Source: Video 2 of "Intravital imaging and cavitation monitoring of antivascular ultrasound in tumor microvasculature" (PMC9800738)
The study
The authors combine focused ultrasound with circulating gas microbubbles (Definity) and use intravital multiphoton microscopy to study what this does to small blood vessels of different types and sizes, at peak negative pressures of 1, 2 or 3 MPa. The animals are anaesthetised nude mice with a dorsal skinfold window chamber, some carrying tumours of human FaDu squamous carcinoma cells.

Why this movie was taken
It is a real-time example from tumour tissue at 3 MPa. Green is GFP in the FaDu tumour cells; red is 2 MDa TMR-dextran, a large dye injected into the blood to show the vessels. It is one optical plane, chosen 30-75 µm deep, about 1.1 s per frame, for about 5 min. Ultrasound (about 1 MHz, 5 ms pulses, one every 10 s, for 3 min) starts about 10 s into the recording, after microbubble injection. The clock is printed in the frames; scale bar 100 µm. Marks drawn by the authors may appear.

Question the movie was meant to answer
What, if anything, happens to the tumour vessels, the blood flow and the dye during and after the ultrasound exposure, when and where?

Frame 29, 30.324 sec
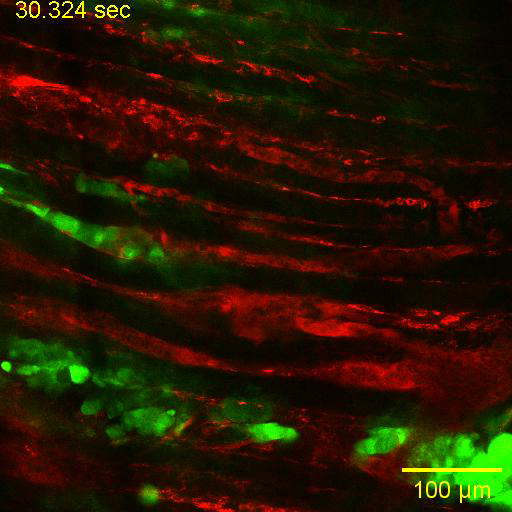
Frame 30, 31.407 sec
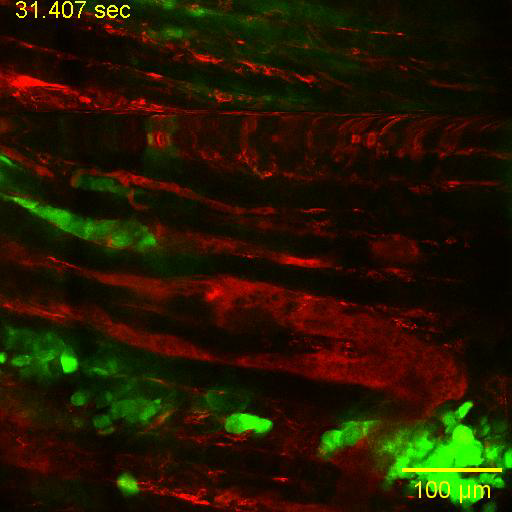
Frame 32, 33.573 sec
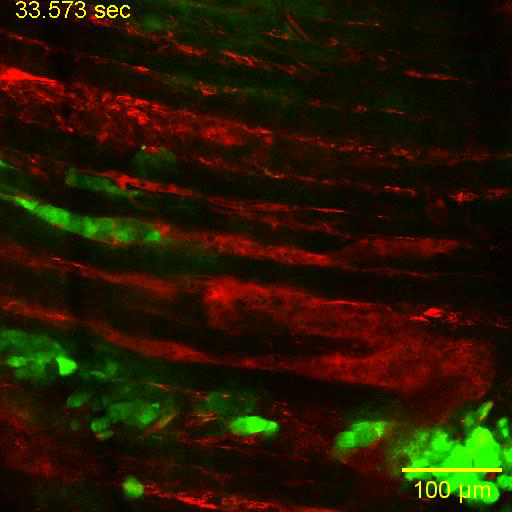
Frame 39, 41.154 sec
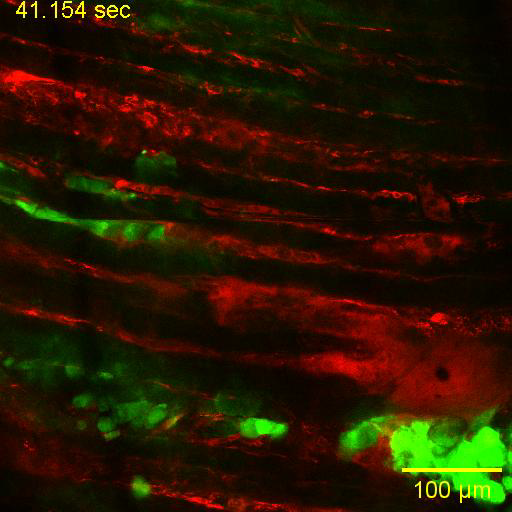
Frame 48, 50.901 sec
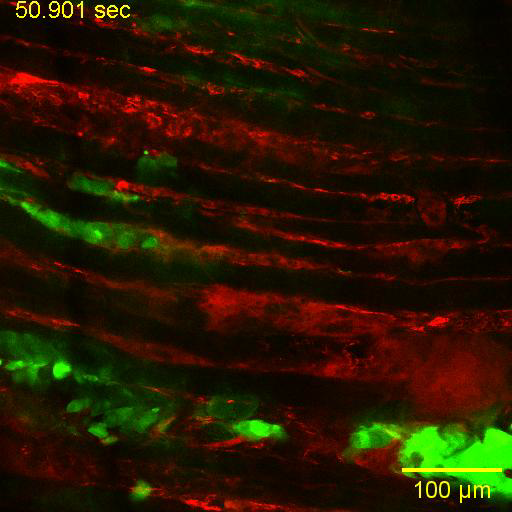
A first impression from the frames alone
A round dye-free body appears with the pulse and shrinks within about a second. Seen: frame 39 contains a sharp, dark, nearly circular body about 13-14 µm wide in otherwise even dextran. At frame 40 only a small dim spot remains, and it is absent later. A smaller dark spot lies near it in frame 39. It is larger than a single Definity microbubble and more circular than the other gaps in the lumen. Inference: it could be a transient gas body from merged microbubbles, which would be a rare direct view of gas at the site and moment of suspected vessel failure. A leukocyte or red-cell clump leaving the plane is the main alternative.

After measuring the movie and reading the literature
Possible gas bubble glimpsed after one ultrasound pulse
After 1 of 18 ultrasound pulses in one movie, a round dye-free body 12-14 µm wide appeared in a dye-filled tumour vessel region and was almost gone a second later; it may be a gas bubble, but a clump of blood cells crossing the imaging plane cannot be ruled out.

Limits first. This is one body, after 1 of 18 expected pulses. Nothing in this video can test for gas, and the test of shrinkage in place came out against it.

The trunk at lower right of this tumour field changes abruptly with the pulses at 21.7, 31.4 and 41.2 s. At the third, pool brightness rises from 68 to 108 within one frame, and inside it sits a dark, smooth, slightly oval body. It is real: 12-14 µm wide, 82% darker than its surroundings, as dark as the inter-vessel band, and without GFP. The within-frame jump puts the pulse near row 219, so the body was scanned about 0.33 s later. One frame on, a fainter, narrower spot keeps a third of the deficit; then it is gone.

It did not repeat. In the pool no other frame of 277 comes close: the ratio is 0.19 in frame 39, at least 0.72 in all 20 pre-pulse frames, and 0.57-0.76 in the other 17 pulse windows. A transient-void filter found nothing in five other movies, but implanted voids show it recovers about half in S6 and S4, under 7% in S7 and S8, and none in S1.

A gas body fits several features: post-pulse timing, dye exclusion, size above a red cell, and loss within the time a rough dissolution estimate allows. Bubbles of similar size have been imaged by multiphoton microscopy in tumour vessels (PMC10887035).

Several measurements go the other way. The body is oval, without a bright rim. Frame 39 samples a displaced plane. While tissue relaxed to frame 40, surrounding dextran moved 11-17 µm but the dark spot only about 5; sliding out of focus would look the same. A smaller spot lasted several frames after an earlier pulse, so cell-like gaps occur here, and the legend of this movie mentions a clot near the largest disruption.

The source text read, Figures 2-6 and the supplement do not describe or plot a visible gas body. High-speed work in chick vessels left the same choice, dissolution or leaving the plane, open (PMC10945333).

Verdict: void, timing and loss are seen; gas, merging and any role in vessel failure are untested. Gas about 45%, cell or clump 42%, stationary structure 11%, artefact 2%. Raw two-channel data with reflectance or third-harmonic detection, or a fluorescent-shell agent, would decide.

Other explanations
1) Red-cell clump, white cell or non-GFP cell crossing the plane: about 42%. For: clots and stagnant red cells are reported here and the Video S2 legend mentions a clot near the largest disruption; the plane was moving and the spot slid relative to the dextran; a smaller spot (ratio 0.50-0.56, about 6 µm by eye) stayed in the trunk in frames 23-26 after the earlier pulse. Against: that spot was smaller, shallower and lasted several frames; the frame-39 body is deeper and smooth.
2) A dye-free stationary structure (fibre, pillar, fat, tissue fragment) brought into focus by displacement: about 11%. For: large motion at frame 39. Against: nothing comparable in the pool box in any other frame.
3) Compression, line-scan or display artefact: about 2%. The edge is graded, the body spans about 14 lines (30 ms), and a remnant follows in the next frame.

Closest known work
Nearest: PMC10887035 (opened). Same: multiphoton imaging of bubbles about 17-18 µm in dextran-filled tumour vessels, associated with leakage. Its criteria against red cells are size and keeping shape while travelling; our body meets size against single cells only, and one-frame visibility cannot meet the second. Differs: bubbles designed to be large, pressure up to 0.4 MPa, lodging 11-50 s. 
PMC10945333 (opened): chick membrane vessels, bubbles at up to 3 MPa leave vessels and may become a circular shadow, 'due to dissolution or movement out-of-plane'. Same ambiguity; different animal, brightfield, millisecond scale.
PMC11798480 (search result only): microbubbles in brain-slice microvessels.
Left as new if gas: one conventional-agent gas body seen 0.33 s after a 3 MPa pulse in a mouse tumour.

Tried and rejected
Looser round-void detectors fired almost everywhere and were discarded; one run gave no output. A deep-void filter still caught persistent gaps, so transience was required. In-place shrinkage test by aligning frames 39 and 40: failed. Plain phase correlation gave implausible shifts and was replaced by block matching. Search for a repeat at the other pulses: none of 17. Hits in frames 49-53 lie outside the pool, at the trunk's upper left edge, and persist. Filter sensitivity was then measured by implants and proved low to moderate. Pulse timing in other movies could not be read reliably.

